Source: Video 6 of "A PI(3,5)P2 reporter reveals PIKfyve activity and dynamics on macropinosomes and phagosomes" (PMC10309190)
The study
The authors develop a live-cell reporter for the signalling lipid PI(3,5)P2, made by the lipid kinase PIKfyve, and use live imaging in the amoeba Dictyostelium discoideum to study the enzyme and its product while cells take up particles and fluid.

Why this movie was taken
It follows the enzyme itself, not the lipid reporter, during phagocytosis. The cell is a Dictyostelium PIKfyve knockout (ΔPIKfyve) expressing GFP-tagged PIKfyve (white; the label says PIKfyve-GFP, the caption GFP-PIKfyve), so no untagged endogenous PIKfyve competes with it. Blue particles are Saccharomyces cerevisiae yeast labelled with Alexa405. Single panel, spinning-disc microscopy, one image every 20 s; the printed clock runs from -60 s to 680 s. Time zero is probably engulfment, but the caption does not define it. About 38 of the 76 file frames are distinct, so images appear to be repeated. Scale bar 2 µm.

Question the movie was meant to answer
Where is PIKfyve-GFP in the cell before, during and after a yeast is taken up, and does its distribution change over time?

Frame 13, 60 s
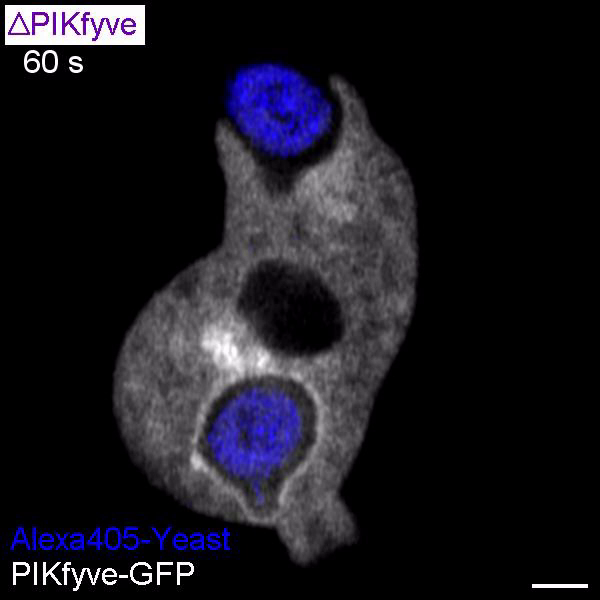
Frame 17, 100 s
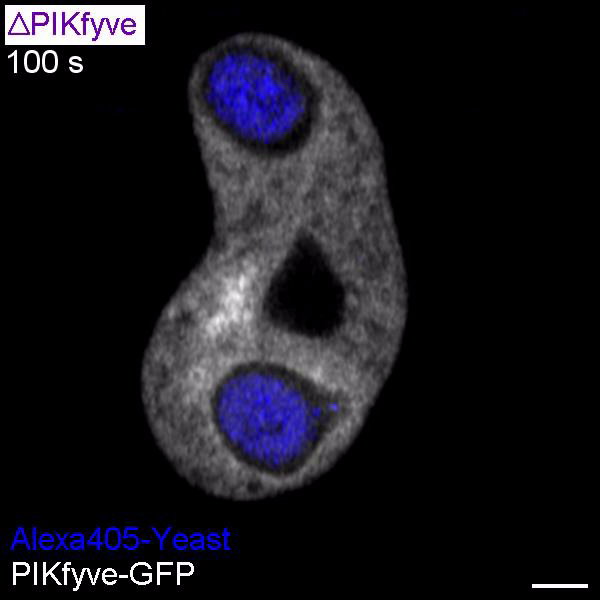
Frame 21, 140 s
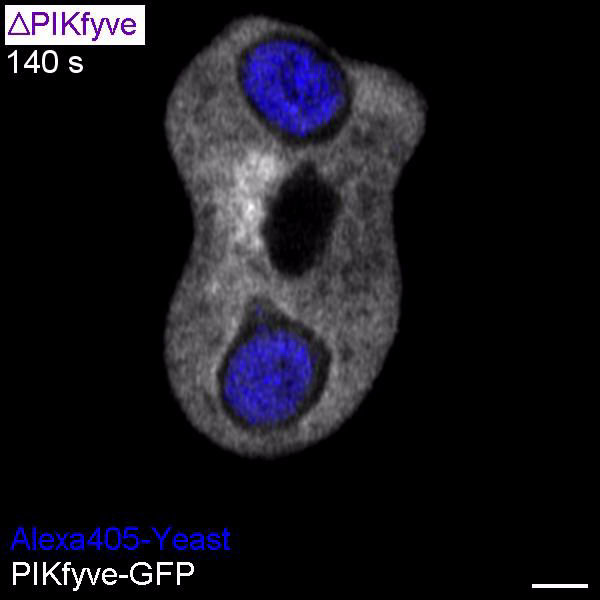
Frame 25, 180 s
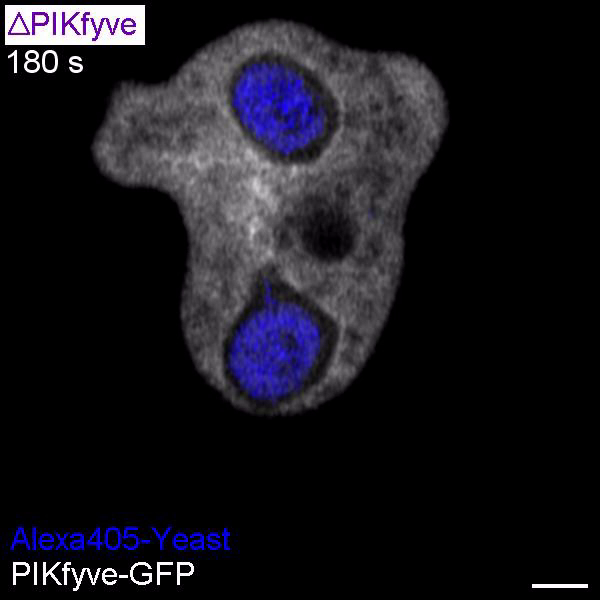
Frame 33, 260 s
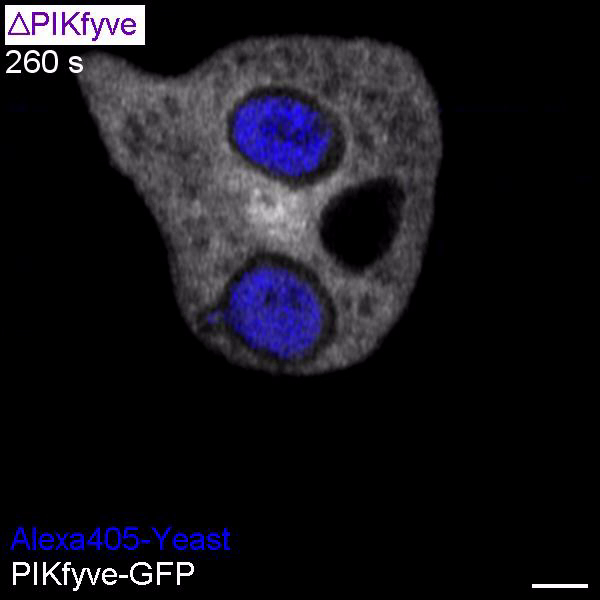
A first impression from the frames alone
The first phagosome rotates in one direction through roughly three quarters of a turn, then stalls and partly turns back. The frames show the funnel facing away from the second phagosome at 60 s, toward the cell flank at 100 s, toward the second phagosome at 140-180 s and toward the opposite flank by 240-260 s. Intermediate positions are visible, so the turn appears continuous and in one direction. The line joining the two yeasts stays nearly fixed until then, so this is not whole-cell rotation. The funnel then holds roughly still and turns partly back from about 540 s. My earlier notes recorded separate turns but missed the consistent direction. Inference: a sustained torque acts on the new phagosome, from microtubule motors pulling off-centre, residual actin or cytoplasmic flow. It spans the period when the PIKfyve rim fades and the phagosome converges with its neighbour, which may be coincidence.

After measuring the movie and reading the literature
A swallowed yeast turns, with no fixed direction
Soon after an amoeba swallows a yeast, the yeast turns about three quarters of a circle inside the cell, but it also swings back and forth, and yeasts in other movies turn the other way.

A freshly swallowed yeast in this one amoeba really does turn through about three quarters of a circle. It carries a small dye-stained projection that serves as a pointer. I measured the pointer and the long axis of the yeast body separately. In all 29 images where the pointer is clear it sits 42 +/- 5 degrees from the axis, so the yeast turns as one solid object in the image plane. The same offset points to a corner visible before uptake. The 'funnel' is thus part of the yeast, not a closure scar.

From 40 to 240 s the yeast turns +292 degrees, while the line to the second yeast moves 9 degrees. The cell as a whole is not rotating then.

The rest of the story changes on measurement. The yeast first turned 48 degrees the other way. Afterwards it does not stall: it swings back about 90 degrees by 300 s, forward 98 by 320 s, and to and fro again near 400 s. The last turn back is mostly shared by both yeasts and the line between them (-82, -76 and -69 degrees).

Is the turning driven one way? The evidence is mixed, and I have withdrawn an earlier claim that it is a random walk. Within this movie most chance tests do not reject random steps, and the best-window test is borderline (p = 0.04-0.09). But these tests would have found a planted steady drift in only 5-29% of trials. In Video 3 a wild-type cell turns its yeast 269 degrees the opposite way, with significant persistence (p = 0.007-0.04). Pooling four phagosomes also favours some persistence (p = 0.005, uncorrected; two share a cell). Against a fixed direction, one of the four turns counter-clockwise and three clockwise, and both Video 7 yeasts reverse. Slowing after 240 s is significant in one of four and absent here.

What is seen, then, is irregular rotation with long runs in two of four phagosomes and no fixed hand. What drives it is untested, since neither microtubules nor actin are labelled. Whether the membrane turns with the yeast is open. The timing beside the fading PIKfyve rim was not tested.

The paper shows the turned pointer in Fig. 5D without comment, and differently oriented yeasts in Figs 4 and S4. In macrophages, frequent phagosome rotation that needs microtubules and tracks acidification is already published (PMC9512794). I rate this a real, ordinary motion: a new instance, in Dictyostelium, of a known kind.

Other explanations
1. Sustained torque giving one-way rotation, 12%. For: V6 +292 deg and V3 -269 deg at a similar age. Against: V6 turns the other way just before, pauses, then reverses by about 90 deg; V7 yeasts reverse; hand differs. Cause untestable here; V6 test underpowered.
2. An early mobile phase that then settles, about 20%. For: early/late rms step V3 38.6/14.9 (p 0.009), V7 32.8/22.5 and 44.2/25.8. Against: neither V7 yeast is significant (p 0.35, 0.29) and V6 does not slow (36.6/34.7, p 0.40). Clear in 1 of 4.
3. Artefact of focus, out-of-plane pockets or segmentation, under 3%: fixed offset in 29 of 29 clear images, steady area.
4. Whole-cell rotation: excluded at 40-240 s by three reference directions; explains most of the late turn back.
5. Time aliasing: steps reach 98 deg; within 40-240 s none exceeds 64 deg. Other movies have a 180 deg axis ambiguity, resolved by continuity; contour matching agreed in V3 and V7.

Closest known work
Nearest, opened by passages: PMC9512794. Phagosomes carrying 1 µm snowman particles in macrophages 'rotated frequently' at up to 0.15 rad/s (8.6 deg/s); fast rotation disappeared in nocodazole; rotation speed correlated with acidification rate. Same: cargo rotation early in maturation. Left as new: a ~3 µm yeast in Dictyostelium, one-way runs near 270-290 deg in 2 of 4 phagosomes, of opposite sign; the passages read do not discuss handedness.
PMC3022777, opened by passages: Dictyostelium and budded yeast, uptake force at the neck; no rotation passage found. Not opened: PMC5638882, PMC11304332 (nanorod rotation in endosomes), PMC5719076 (macrophage phagosome transport by size).

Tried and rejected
'Pure random walk': withdrawn after a check (pooled persistence p 0.005; V6 test has 5-29% power). Common handedness: rejected, 1 ccw and 3 cw. Membrane co-rotation from docked SnxA vesicles in V2 WT: ring shift vs yeast turn r = 0.25, inconclusive, so whether the membrane turns with the yeast is unknown. V2 ΔPIKfyve tracking: segmentation jumps, and axis and contour methods disagree early; used only qualitatively. Turn size vs phagosome displacement: r = 0.38, includes cell movement. Second V6 yeast: no reliable projection, 180 deg ambiguity unresolved. V7 second yeast: taken up later than the clock zero and area varies 2,121-4,583 px, so its age and small turns are uncertain.

